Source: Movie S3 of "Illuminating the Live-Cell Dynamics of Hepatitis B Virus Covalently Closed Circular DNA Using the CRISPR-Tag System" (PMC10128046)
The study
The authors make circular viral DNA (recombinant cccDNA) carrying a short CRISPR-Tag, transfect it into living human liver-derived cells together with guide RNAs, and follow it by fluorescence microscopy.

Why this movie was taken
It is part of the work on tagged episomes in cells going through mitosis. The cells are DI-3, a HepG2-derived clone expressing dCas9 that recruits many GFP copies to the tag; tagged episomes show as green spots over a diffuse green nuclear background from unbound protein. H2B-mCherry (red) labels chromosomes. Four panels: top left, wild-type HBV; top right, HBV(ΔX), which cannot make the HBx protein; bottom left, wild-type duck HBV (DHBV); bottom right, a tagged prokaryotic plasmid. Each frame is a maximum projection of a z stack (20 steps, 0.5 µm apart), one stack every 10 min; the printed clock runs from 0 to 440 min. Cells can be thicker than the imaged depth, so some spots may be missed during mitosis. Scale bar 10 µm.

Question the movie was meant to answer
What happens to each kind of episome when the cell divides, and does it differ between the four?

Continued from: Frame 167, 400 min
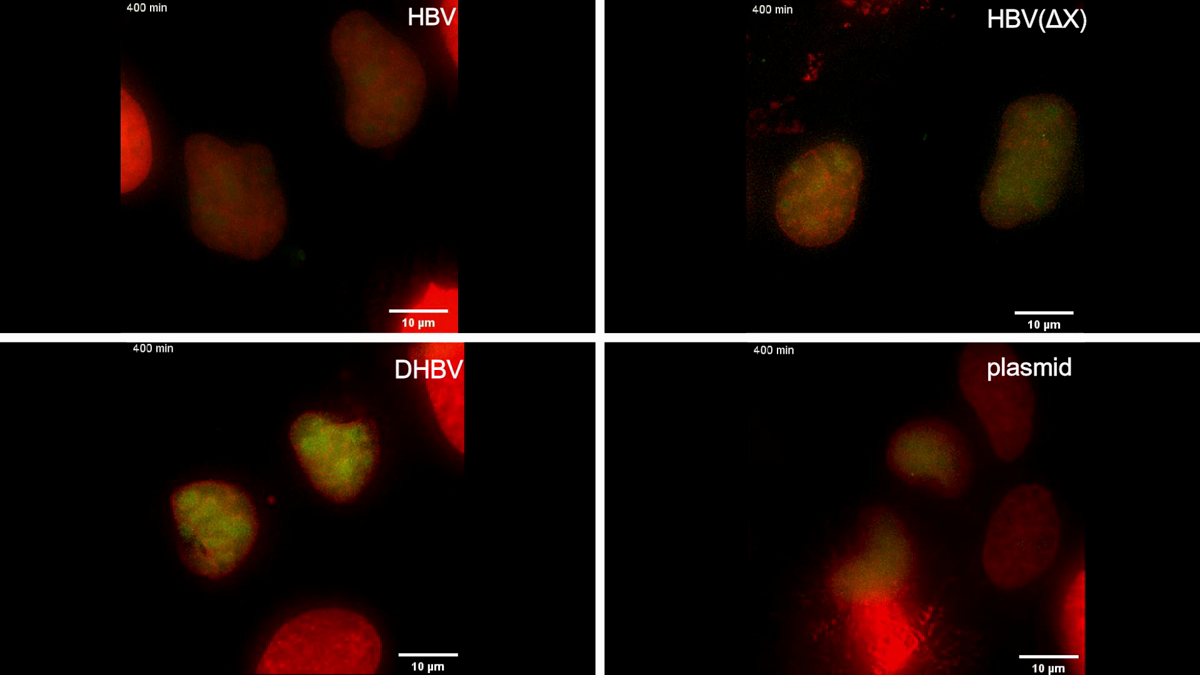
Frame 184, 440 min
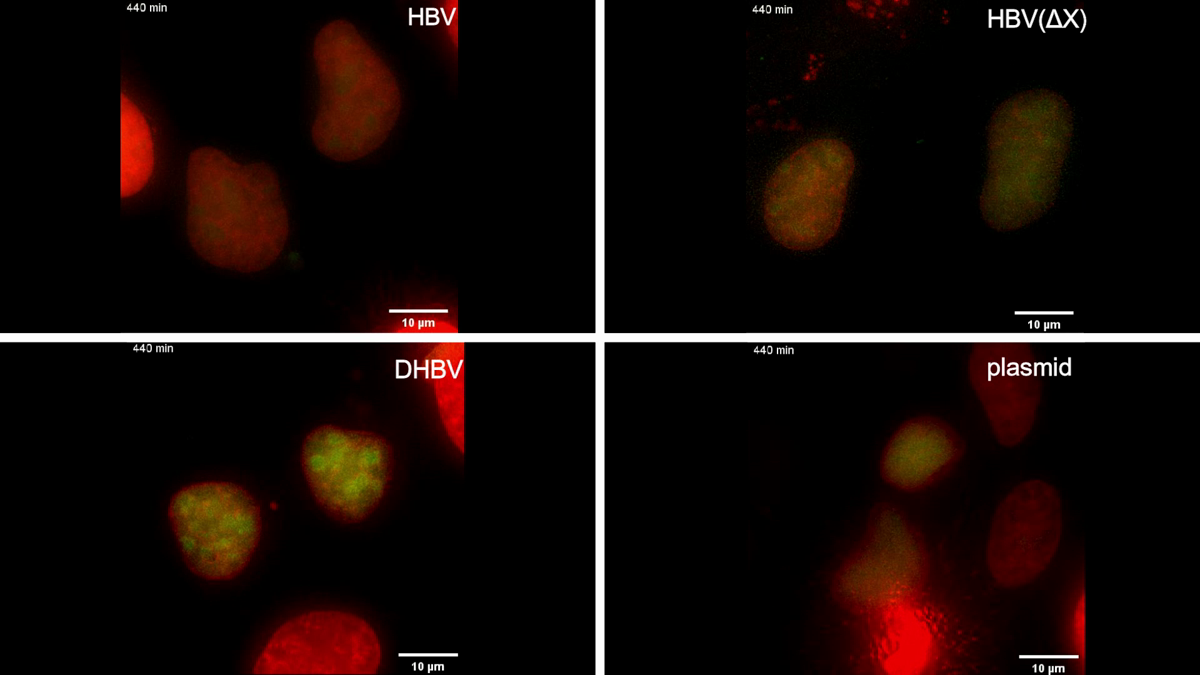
All eight daughter nuclei are now in interphase, and almost all episome spots have dropped from view. The HBV(ΔX) nucleus is the exception for a time: a sharp spot overlies it at 400-410 min and is too faint to separate from background by about 420-440 min. It may be inside or merely above or below, so recovery into the nucleus is neither shown nor excluded. The plasmid spot is still at one nuclear edge at 410 min; at 420 min only a very faint spot lies just outside, and none is seen from 430 min. In the DHBV daughters, the GFP-rich patches become rounder and more distinct by 440 min. These are probably nucleoli reassembling and fusing as early G1 proceeds; they are too large and smooth-edged to be called episome spots.

The GFP patch beside one wild-type HBV nucleus, roughly 2-3 µm across, stays just outside it and carries no obvious H2B-mCherry, so it is unlikely to be a chromosome-containing micronucleus. It could be clustered excluded episomes, or GFP held in a cytoplasmic compartment such as a lysosome. In other cells, transfected plasmid foci that form in the nucleus are mostly sorted into the cytoplasm during mitosis, and cytoplasmic plasmid is wrapped in an ER-derived membrane (PMC10559310).

Failure to join the chromosomes is thus clearest for HBV(ΔX), whose spots lay outside a working nucleus for hours. Wild-type HBV and plasmid circles also stayed off the plate, but each was last followed over or at the edge of a nucleus, and DHBV is unresolved. With one cell each, no difference between the four, and no role for HBx, is shown.

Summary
Circular episomes lack centromeres, so when mitosis opens the nucleus they must hold onto chromatin or risk being left in the cytoplasm. In interphase the wild-type HBV spots wandered only locally. Its envelope opened at 70-80 min, chromosomes remained unaligned through a long metaphase, and anaphase came at 170-180 min. HBV(ΔX) had condensed chromosomes by 100 min and separated them by 130 min; DHBV had opened its nucleus by 270 min and was in anaphase by 300 min; the plasmid cell opened at 300-310 min and was in anaphase by 340 min.

During mitosis, the clearest HBV, HBV(ΔX) and plasmid spots lay beside the chromosomes rather than joining the plate, and those that could be followed furthest ended with one daughter. As daughter nuclei reformed, unbound GFP returned within about 30-40 min of anaphase, showing renewed import, probably through sealed envelopes. Two or three HBV(ΔX) spots then lay outside or at the edge of one daughter's nucleus; two vanished by about 200 min and one still appeared at its edge to about 340 min. By 440 min all eight daughter nuclei were in interphase, with no episome convincingly recovered.

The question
The movie answers this partly. HBV(ΔX) gives the clearest result: its episomes lie beside the chromosomes at 100 min, pass to one daughter at 130-140 min and remain outside its rebuilt nucleus at 170-190 min, although a spot overlies that nucleus at 360-410 min and may be inside, above or below it. Wild-type HBV has spots off the plate at 90-170 min; one can be followed between the separating sets at 190 min to the edge of one at 200 min and over its nucleus at 210-220 min, so exclusion is not shown. Two plasmid spots sit at the edge of one chromosome set at 340 min, and one remains at that nucleus's rim to 410 min. DHBV spots faded before mitosis and cannot be followed. In the companion movie, by contrast, TR-bearing episomes in a LANA-expressing cell gather in a plate-like band and reach both daughters. The circles here therefore behave as if not firmly tethered, but with one cell each and limited depth, neither universal loss nor a difference between the four is shown.

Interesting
The wild-type HBV cell took about 100 min from envelope opening to anaphase, against roughly 30 min in the others, and a chromosome was still off the plate at 170 min, in the last stack before anaphase. Unaligned chromosomes probably kept the spindle checkpoint active, and the cell may have slipped past it or aligned the last one just in time. The delay is clear but its cause is unknown: HBx, chromosome instability or light damage are all possible. Timing many cells with and without HBx at finer intervals, and inhibiting MPS1, would test this.

Two HBV(ΔX) spots vanished outside the nucleus, while a diffuse GFP patch persisted beside a wild-type HBV nucleus to 440 min. Cytoplasmic episomes might be degraded or enclosed, as transfected plasmid is in other cells (PMC10559310), but I am unsure that the patch contains DNA. DNA FISH with LAMP1, emerin, BAF and cGAS staining would distinguish DNA loss from label loss and identify any compartment. A lamina marker imaged in full three-dimensional stacks would show whether the spots at or over nuclei are inside.

An H2B-positive dot stays between the DHBV daughters from 340 to 440 min without obvious GFP. It may be a chromatin fragment, perhaps left in the intercellular bridge, or a micronucleus that imports poorly; confidence is moderate that it is chromatin. The HBV(ΔX) and plasmid daughters instead have a GFP spot midway between them that is probably midbody. Lamin, centromere, midbody and DNA staining, with an import reporter, would tell.

